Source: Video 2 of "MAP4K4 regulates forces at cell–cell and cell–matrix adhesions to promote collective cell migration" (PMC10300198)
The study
The authors use A431 cells, a human squamous epidermoid carcinoma line that grows in small clusters and migrates collectively, and change MAP4K4 activity or level (knockout, kinase inhibitor, overexpression) to test what this serine/threonine kinase does in cell movement and adhesion.

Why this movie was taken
It is part of the characterisation of MAP4K4 in cells that touch their neighbours. Live A431 cells express wild-type MAP4K4 fused to eGFP (left panel, labelled MAP4K4) and E-cadherin fused to mRuby, a marker of cell–cell junctions (right panel, labelled E-Cad). Both panels show the same field. The amount of eGFP–MAP4K4 differs from cell to cell. No drug treatment is mentioned. Confocal time-lapse in grayscale, with signal dark on a light background. 60 frames; the caption gives 15 s between frames, but the matching figure legend says every 30 s for 30 min, so the interval is uncertain. No clock or scale bar is visible in the frames seen.

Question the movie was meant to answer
Where is MAP4K4 in cells that have neighbours, relative to E-cadherin, and how do its distribution and the cells' contacts behave over time?

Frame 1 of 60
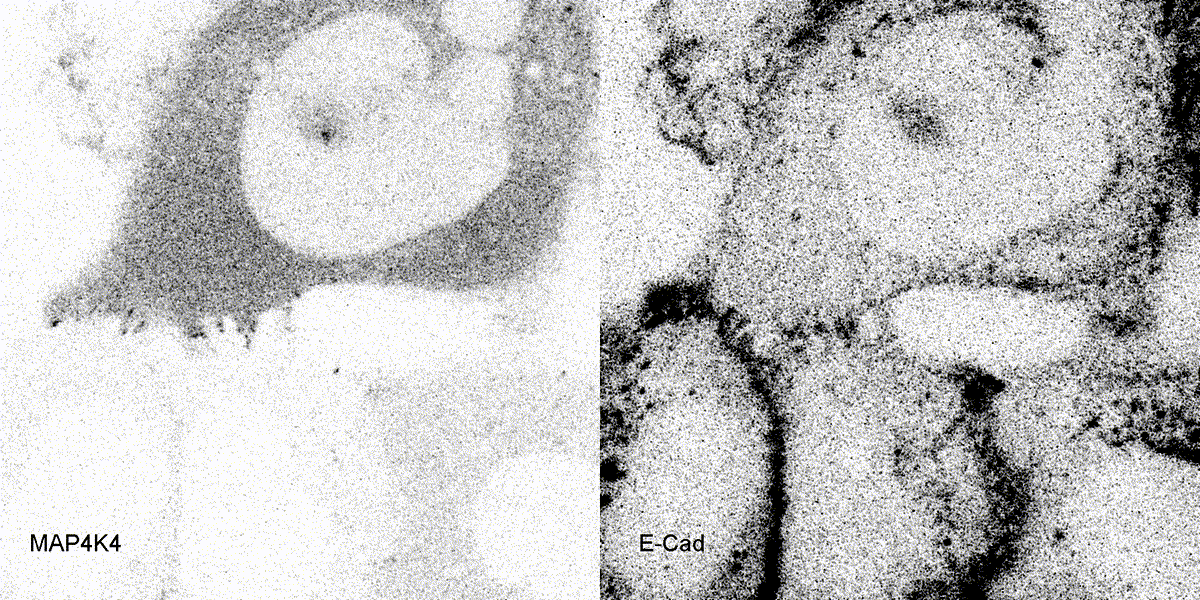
A431 cells hold together through E-cadherin, whose extracellular domains bind between neighbours in a calcium-dependent way while catenins link its tail to contractile actin. A junction therefore persists only while adhesion and pulling forces stay balanced. MAP4K4 is a Ste20-family kinase known from other work to regulate focal adhesion dynamics and, in endothelial cells, to drive membrane retraction through ERM membrane–cytoskeleton linkers (PMC10136566). The movie asks whether it also sits where cells touch, and how those contacts behave.

The upper cell expresses far more eGFP–MAP4K4 than its neighbours. The kinase fills its cytoplasm and is largely excluded from the nucleus, apart from a small spot that appears in both channels, perhaps a nuclear infolding. Along its lower border this cell ends in short, finger-like projections with small MAP4K4 concentrations at some tips, and the patchy E-cadherin there is strongest at those tips. The low-expressing cells below share a thick, continuous junction; a very faint MAP4K4 line follows it, though bleed-through could explain that. An oval region lacking both markers, probably an open gap, separates the fingers from a second E-cadherin-marked contact at the cell's opposite corner. Ragged membrane carrying both markers, probably ruffles, extends from its free flank.

The fingers could be retraction fibres still anchored to a neighbour, or protrusions building a new contact. One frame cannot separate these, nor show that high MAP4K4 causes the patchy junction.

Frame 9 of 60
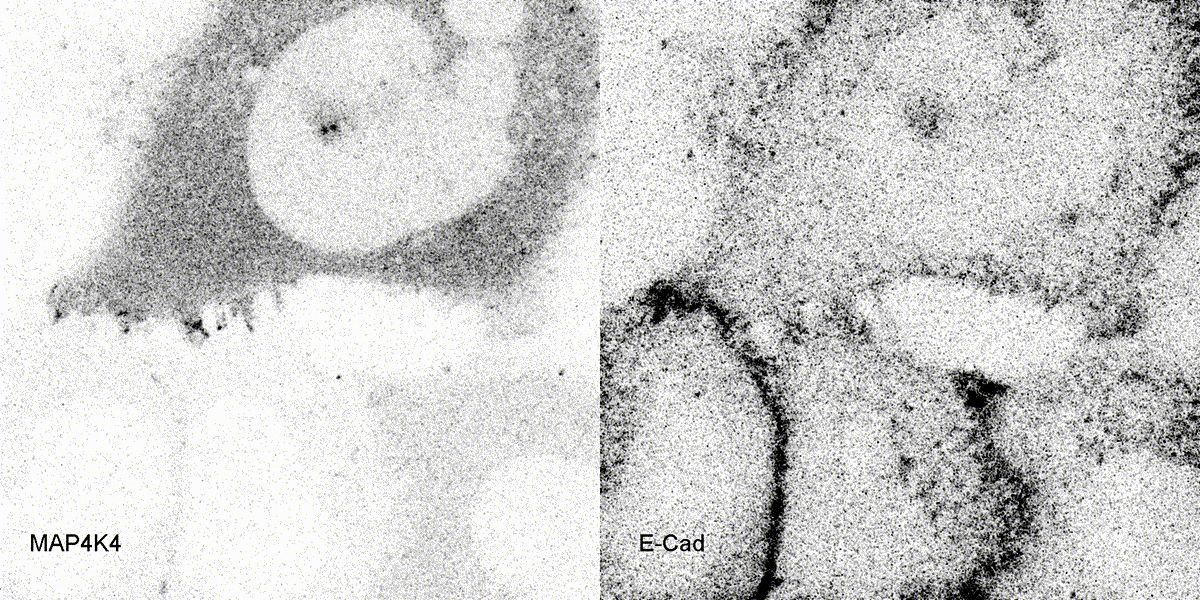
The high-expressing cell is withdrawing ruffled membrane from its free flank while it gathers MAP4K4 at the ends of its fingers. The ragged folds carrying both markers draw in toward the cell body and are nearly gone by frame 9, so the cell is pulling back on this side too. Along the border with the cells below, dense MAP4K4 spots at the left corner and among the central fingers become clearer although the surrounding cytoplasm does not darken, so this is probably local enrichment, perhaps helped by a slight focus change. The fingers stay at nearly the same sites. On the side nearest the gap they look longer as the cell edge between them draws back slightly, which favours tethered retraction fibres over new protrusions, without proving it.

The gap beside them enlarges modestly toward the fingers, as expected if pulling exceeds adhesion there. E-cadherin remains patchy along this border, and small clear pockets appear near it, while the low-expressing cells keep their continuous junction. That intact junction also fades, so photobleaching probably explains part of the E-cadherin loss, but the flank loses proportionally far more because its membrane has moved away. MAP4K4 tip enrichment could mark adhesion sites under tension, but no adhesion marker tests this.

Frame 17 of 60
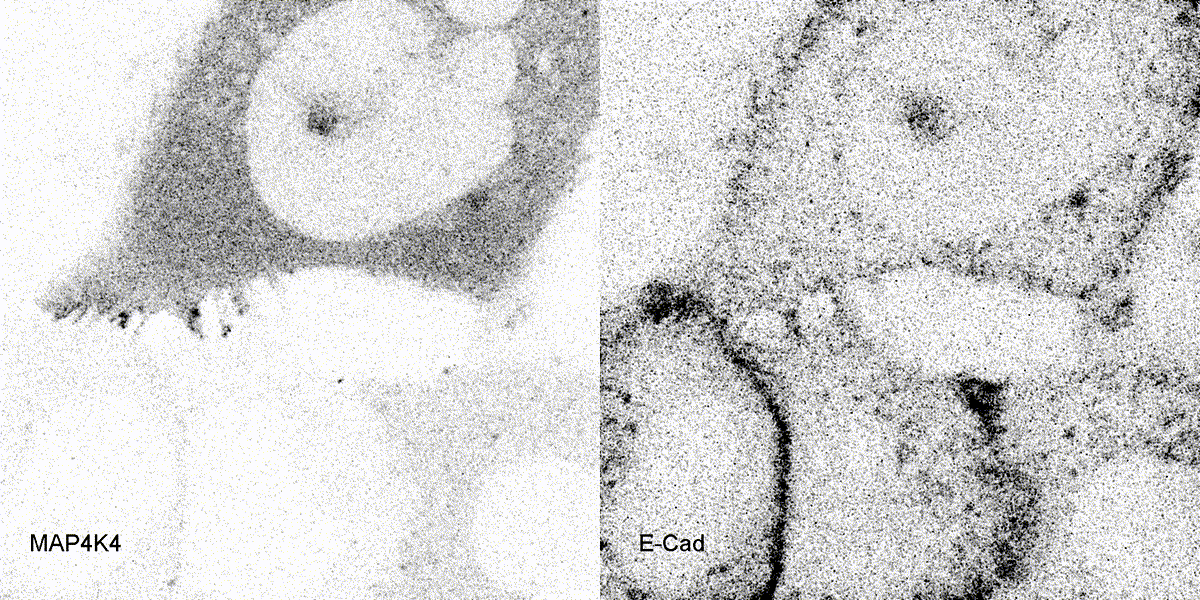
The contact beneath the high-expressing cell is now coming apart at discrete points. The small clear pockets grow into two rounded openings outlined by weak E-cadherin, most clearly late in this interval. They lie among the MAP4K4-tipped fingers, whose tips hold roughly the same sites. This strengthens the idea that the fingers are tethers left where adhesion persists while membrane between them separates, although the pockets could instead be vacuoles.

At its left corner, the cell now shows a comb of several MAP4K4-rich fingers and reaches slightly outward, so extension may be occurring there too. This comb overlaps an E-cadherin-rich patch, and the central tips also sit on small E-cadherin spots brighter than the membrane on either side. MAP4K4 enrichment and the remaining cadherin therefore coincide along this border. MAP4K4-filled cytoplasm adds little signal to the E-cadherin channel, so bleed-through is unlikely to account for this, although each finger also simply holds more membrane than the opening beside it. The cell's opposite lower flank draws inward, probably under actomyosin tension, and the large gap widens only slightly toward the fingers. The low-expressing cells keep their junction, but this comparison cannot establish that MAP4K4 level causes the difference.

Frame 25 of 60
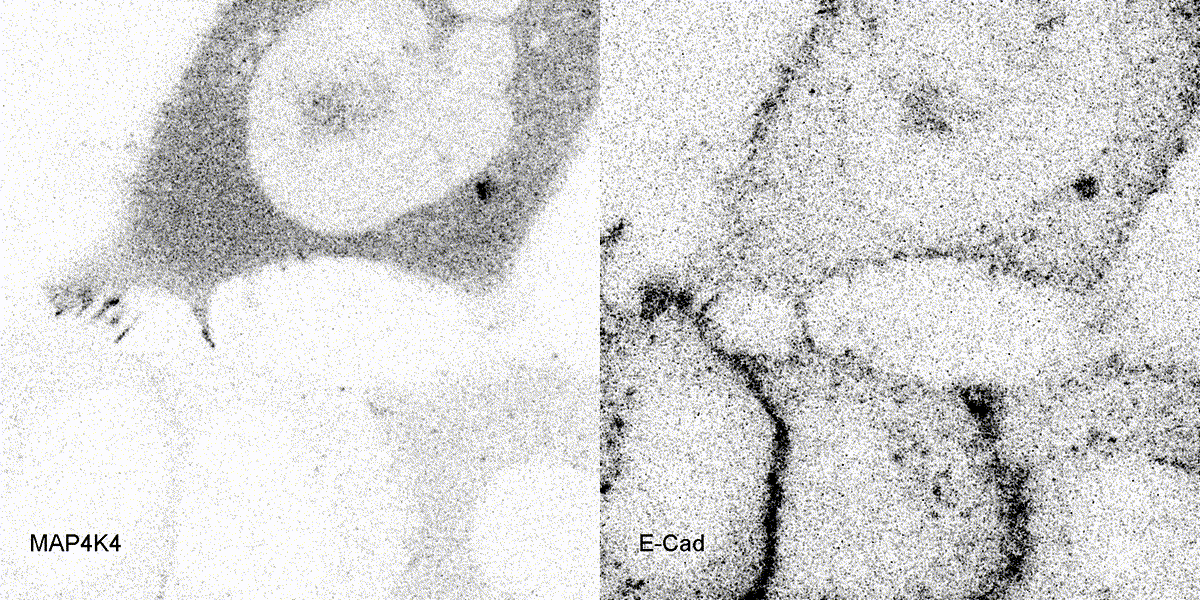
The contact under the high-expressing cell is failing stepwise, with the load passing to fewer attachments. First the pocket nearest the large gap opens into it, as the finger between them disappears. Then the remaining pocket widens, and by the end one tapered strand with a MAP4K4-rich tip separates it from the gap. E-cadherin lines this strand and marks a peak in the lower neighbour's edge at its tip, consistent with a membrane bridge still pulling on that neighbour. The merger makes a vacuole unlikely for that pocket and favours intercellular gaps and retraction tethers. At the cell's opposite corner the flank retreats and the E-cadherin patch beneath it fades, so that contact is weakening too.

At the left corner, the MAP4K4 spots lengthen into oblique streaks beside the persistent E-cadherin patch, perhaps as adhesions or fingers align with tension. The low-expressing cells' junction stays continuous but bends from a smooth curve into an angle, suggesting that forces on it are changing.

A perinuclear spot, already clear for E-cadherin at the start of this interval, abruptly gains MAP4K4 between frames 17 and 18 and keeps both. It is probably a vesicle. The strong E-cadherin signal with little MAP4K4 at frame 17 argues against bleed-through into the MAP4K4 channel, though focus could contribute. MAP4K4 marks the surviving attachments, but whether it holds or dismantles them remains open.

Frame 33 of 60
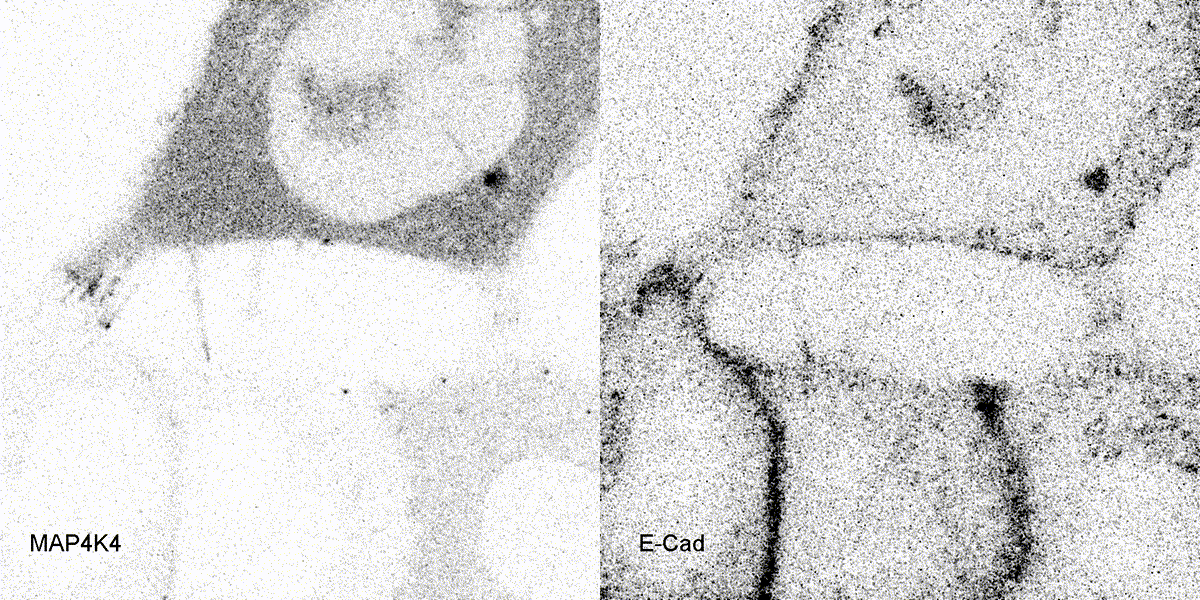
The upper cell now pulls its central border free of the lower neighbour, leaving a membrane tether where the last strand held. Most of the change falls within one step, from frame 27 to 28. The strand's broad base collapses into a fine thread, while its tip shifts the opposite way as the neighbour's edge, until then drawn up into a peak, flattens. Such mutual recoil is expected of a contact under tension from both cells, and a thread that stays attached while its base recedes strongly supports a retraction fibre over a new protrusion. The two spaces become one oval gap, crossed by a fainter second thread beside the first.

The cell then withdraws slowly, its nucleus shifting away from the left corner. There the MAP4K4 streaks draw closer together beside the E-cadherin patch, which still anchors the cell. At the opposite corner, a faint strand carrying both markers also remains beneath the cell, reaching toward the low-expressing cell across the gap. MAP4K4 at the main thread's tip drops in the same step as the recoil, perhaps through release or simply less volume in the plane. E-cadherin traces the thread, then fades to a small remnant on the neighbour's side.

An E-cadherin-rich fold without MAP4K4 sweeps in next to the anchoring patch and folds back by about frame 32, so a low-expressing neighbour is moving too. The low-expressing cells' junction remains continuous.

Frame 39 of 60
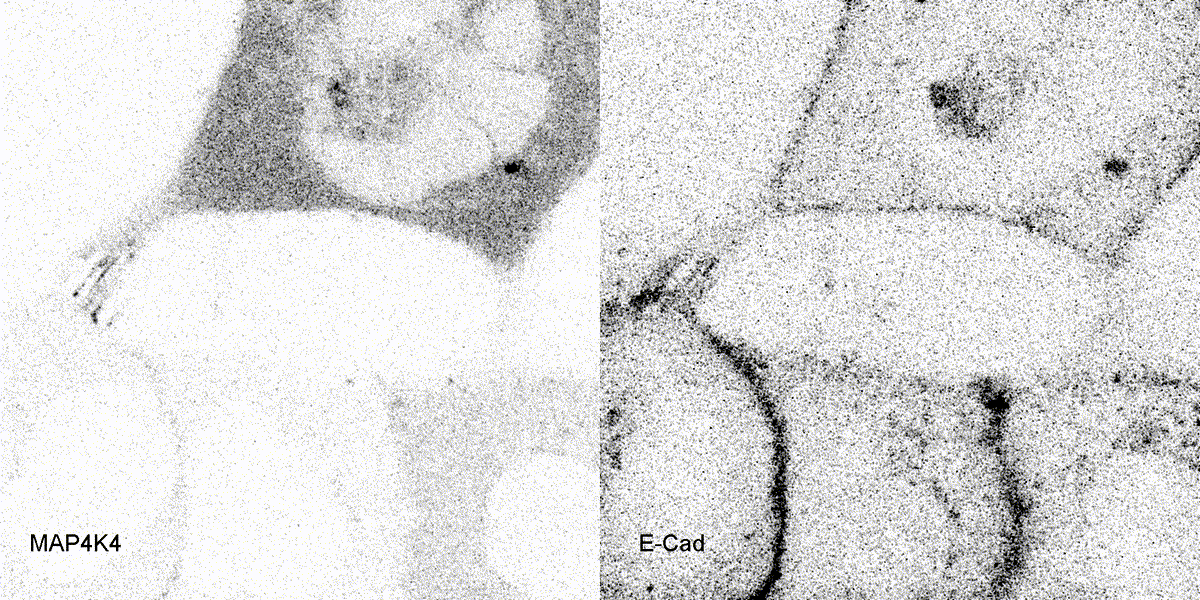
The upper cell loses its last visible threads across the middle of the gap and withdraws faster as they go, leaving its two corners to carry the load. The middle of its lower edge, slow until frame 33, moves roughly four times as fast by frame 39. The main thread keeps its span but thins, fading to almost nothing by frame 39; it may have broken or left the focal plane. Near the fainter second thread, a short MAP4K4-rich rod appears abruptly in frame 36, ending short of the neighbour with E-cadherin signal near its tip, then fades over three frames. In frame 37 its two markers no longer line up, as expected if it moved between exposures. This is probably a released fibre recoiling and thickening, although a brief protrusion entering focus is possible.

The cell body and nucleus keep moving away from the left corner, drawing the cytoplasm there into a narrow stalk. MAP4K4 streaks lengthen along it, and the E-cadherin patch resolves into partly parallel strands, so both probably lie on membrane fingers stretched along the pull. The opposite corner hardly moves while the edge beside it rises, so it sharpens to a point above its faint strand, which is therefore probably still holding. Retention of MAP4K4 at the left corner favours enrichment at loaded attachments, but tension is not measured. The low-expressing cells' junction remains continuous.

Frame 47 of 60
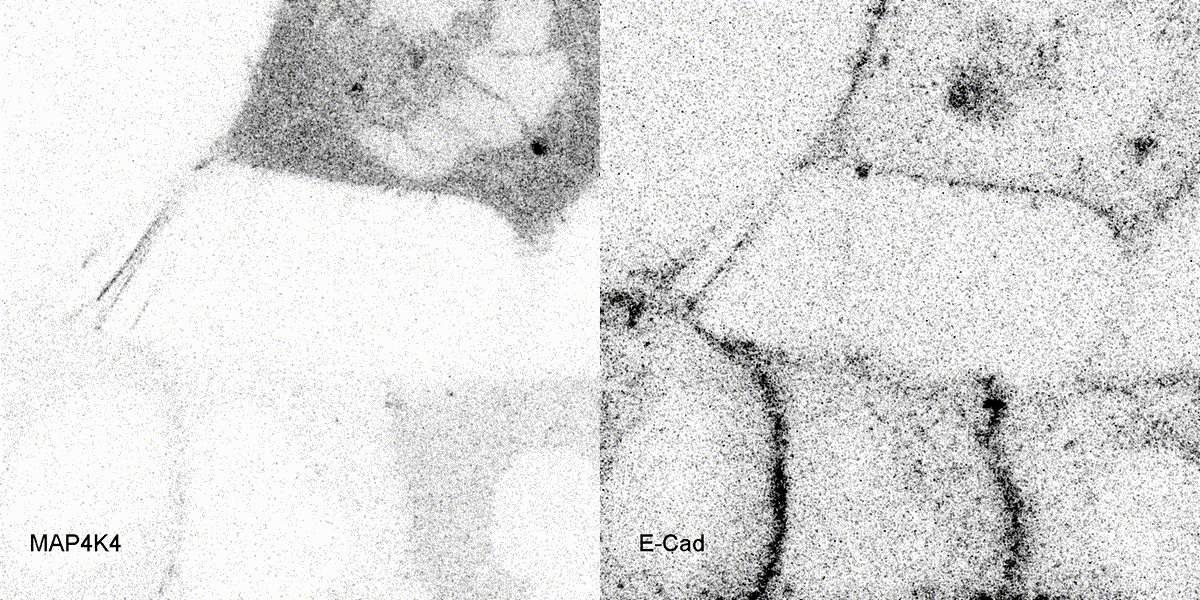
The upper cell springs away once its central threads are gone, then nearly stops, drawing its body out of the left-corner stalk and leaving long retraction fibres anchored at the neighbour. Its lower edge withdraws fastest around frames 40 to 42 and slows sharply after frame 43, as expected if tension is released and then taken up by the remaining tethers. Most fibre ends stay near the same sites, so the fibres lengthen by roughly half and the cytoplasm between them drains away. The comb of streaks is reduced to two or three clear fibres plus a faint short one. Some have probably let go or merged, though others may have left the focal plane. The faint strand at the opposite corner thins as that corner, too, begins to lift.

MAP4K4 extends along the fibre shafts rather than mainly at their ends. This weakens the idea of enrichment only at loaded attachments: the kinase may associate with the fibre's membrane or actin, or cytosol may simply remain inside. E-cadherin also traces the fibres to the neighbour's E-cadherin-rich patch, so the physical link persists. A small E-cadherin spot rides along the retracting edge, perhaps a remnant of a released contact.

The nucleus becomes crossed by thin clefts and cytoplasmic signal covers much of its outline, probably as the body thickens and the imaged plane meets a different level. The low-expressing cells keep their junction.

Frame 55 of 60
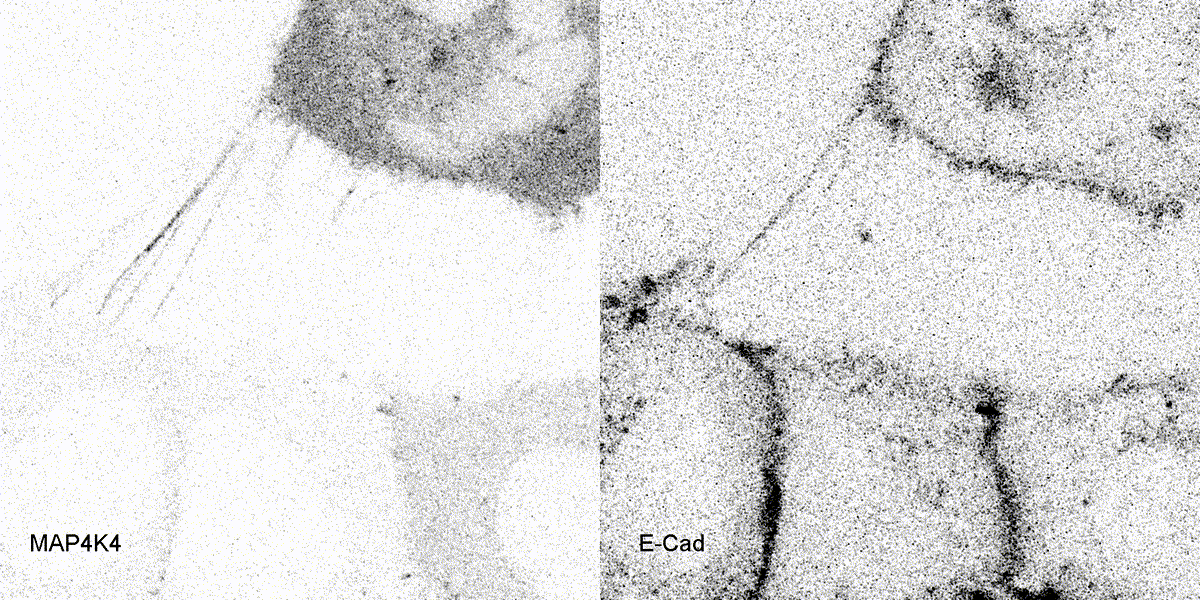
The upper cell keeps withdrawing, leaving anchored membrane behind at the neighbour and now also along its free lower edge. Its corner recedes further while most fibres lengthen to ends that hold similar sites. At least four MAP4K4-bearing fibres now fan out, so some of the apparent loss in my last note was bundling or focus rather than detachment. The densest MAP4K4 segment behaves differently: it leaves the anchored end and moves cellward along the bundle about as fast as the corner recedes. It could be one fibre that has let go and is being reeled in, or MAP4K4-rich material carried along a fibre.

From frame 48, short MAP4K4 strands appear beneath the cell. The clearest carries a bead that stays nearly in place as the edge backs away, which favours retraction fibres over filopodia. They end in the gap without reaching a neighbour, so they are probably held by the substrate, although no adhesion marker shows this. The faint strand at the opposite corner is lost from view after about frame 48, and that corner pulls in late in the interval.

E-cadherin follows only one or two of the long fibres and shows no consistent signal in the short ones. MAP4K4 in fibres therefore need not mark cadherin contacts, though weak, bleached E-cadherin could be missed. E-cadherin still lines the cell's free edge, and the low-expressing cells remain joined.

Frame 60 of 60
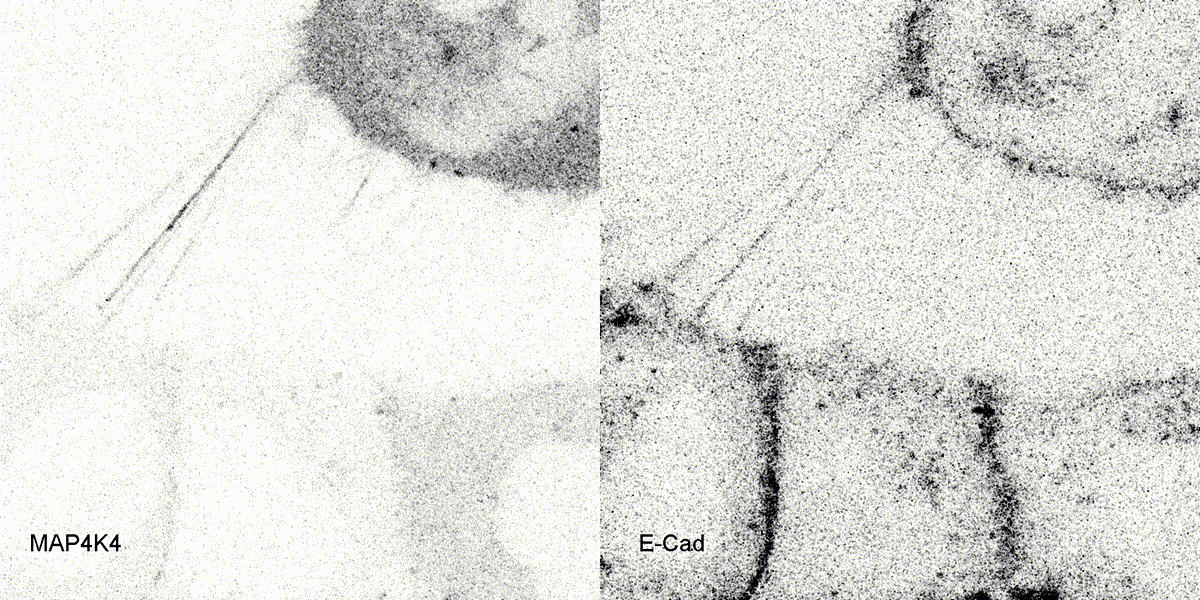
By the end of the movie, the upper cell has rounded away from its neighbours but is still tethered by retraction fibres to the E-cadherin-rich patch. Its corner keeps receding and the outer fibre ends hold roughly the same sites, so the fibres lengthen further. Their roots now gather at one point, and the inner fibres fade, probably through merging, detachment or leaving focus. The dense MAP4K4 segment on the main shaft goes on moving cellward, a little less than the corner does but more than even stretching of the fibre would carry it. Reeling-in of a released fibre along its neighbour, or transport along the shaft, fits better than stretch alone.

E-cadherin traces at least two long fibres to the patch, so the cadherin-bearing link persists. It also thickens along the receding corner, perhaps where membrane folds as the cell rounds. Beneath the cell, short MAP4K4 fibres are exposed as the edge withdraws, and puncta sharpen at that edge, possibly fibre roots. In other interphase cells, partial loss of substrate adhesion is enough to trigger actomyosin-driven rounding with retraction fibres (PMC10165398), which this sequence resembles.

The low-expressing cells stay joined. MAP4K4 therefore appears in cytoplasm and retracting membrane more clearly than at stable junctions, but one high-expressing cell cannot show that it causes separation.

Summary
A431 cells stay joined while E-cadherin adhesion, coupled to actin, withstands cell pulling. Here one cell with high eGFP–MAP4K4 leaves low-expressing neighbours. Times use 30 s per frame, matching the stated 30 min; halve them if the interval was 15 s.

At 0 min its lower border has MAP4K4-tipped fingers and patchy E-cadherin, and ruffled membrane on its free flank withdraws over the first 4 min. By 8 min (frame 17) rounded openings separate the fingers. By 12 min (frame 25) one has merged with the neighbouring gap, leaving a tapered strand. At 13–13.5 min (frames 27–28) the strand collapses to a thread as both cells' edges recoil. The threads are lost from view by 19 min (frame 39), and the lower edge withdraws fastest at 19–20.5 min, then slows. Both corners still hold: a faint strand at one persists to about 23.5 min (frame 48), and membrane at the left corner is drawn into long retraction fibres. From about 23.5 min short fibres appear beneath the cell, probably held by the substrate. At 29.5 min the cell is rounder but still tethered, while the low-expressing cells remain joined. Contraction probably drives this, though no force or myosin was measured.

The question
The movie answers this partly. MAP4K4 is mainly cytoplasmic, with enrichment at finger tips along a failing contact (frames 1–25), then along retraction fibres (frames 33–60). At the failing border it coincides with the remaining E-cadherin: the finger tips sit on E-cadherin spots, as do the left-corner patch and the last strand. It later overlaps E-cadherin on some long fibres but also marks short fibres with no consistent E-cadherin, and the strongest E-cadherin junction, between low-expressing cells, carries only a faint MAP4K4 line. MAP4K4 therefore follows retracting or loaded membrane better than E-cadherin amount. In a second movie of the study, two high-expressing cells likewise gather MAP4K4 at their shared contact before separating.

The high-expressing cell's contacts separate stepwise while the others persist, including one made by a neighbour with roughly a quarter of its displayed MAP4K4 signal. One such cell, without a control or kinase manipulation, cannot show that MAP4K4 causes separation; retraction fibres are also reported in the study's control cluster. E-cadherin bleaching, and saturation of the brightest junction, also limit reading signal loss as junction loss.

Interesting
1. The faint MAP4K4 line at the stable junction persists to frame 60 although E-cadherin–mRuby fades. This weakens bleed-through as its source and could mean a small junctional pool, or just cytoplasm or membrane there. Confidence is low to moderate. Single-label controls and tagging of endogenous MAP4K4 beside a membrane marker would test it.

2. The nucleus is already lobed at frame 1, and the patch of cytoplasmic signal within its outline broadens from about frame 22. Thin clefts show by frames 31–33, and cytoplasm covers much of the outline by frames 40–48. The nuclear envelope may fold as cell tension falls, or the nucleus may leave the focal plane as the cell rounds. Confidence is low. Z-stacks with a lamin marker, with and without myosin inhibition, would separate these.

3. A compact perinuclear spot carries E-cadherin by frame 16, gains MAP4K4 abruptly between frames 17 and 18, and fades for both from about frame 53. It could be an endosome holding internalised E-cadherin to which MAP4K4 is recruited; E-cadherin coming first argues against bleed-through into the MAP4K4 channel, but focus could still play a part. Confidence is moderate for a vesicle and low for its origin. Surface-labelled E-cadherin uptake with Rab5 or Rab11 markers would test this.

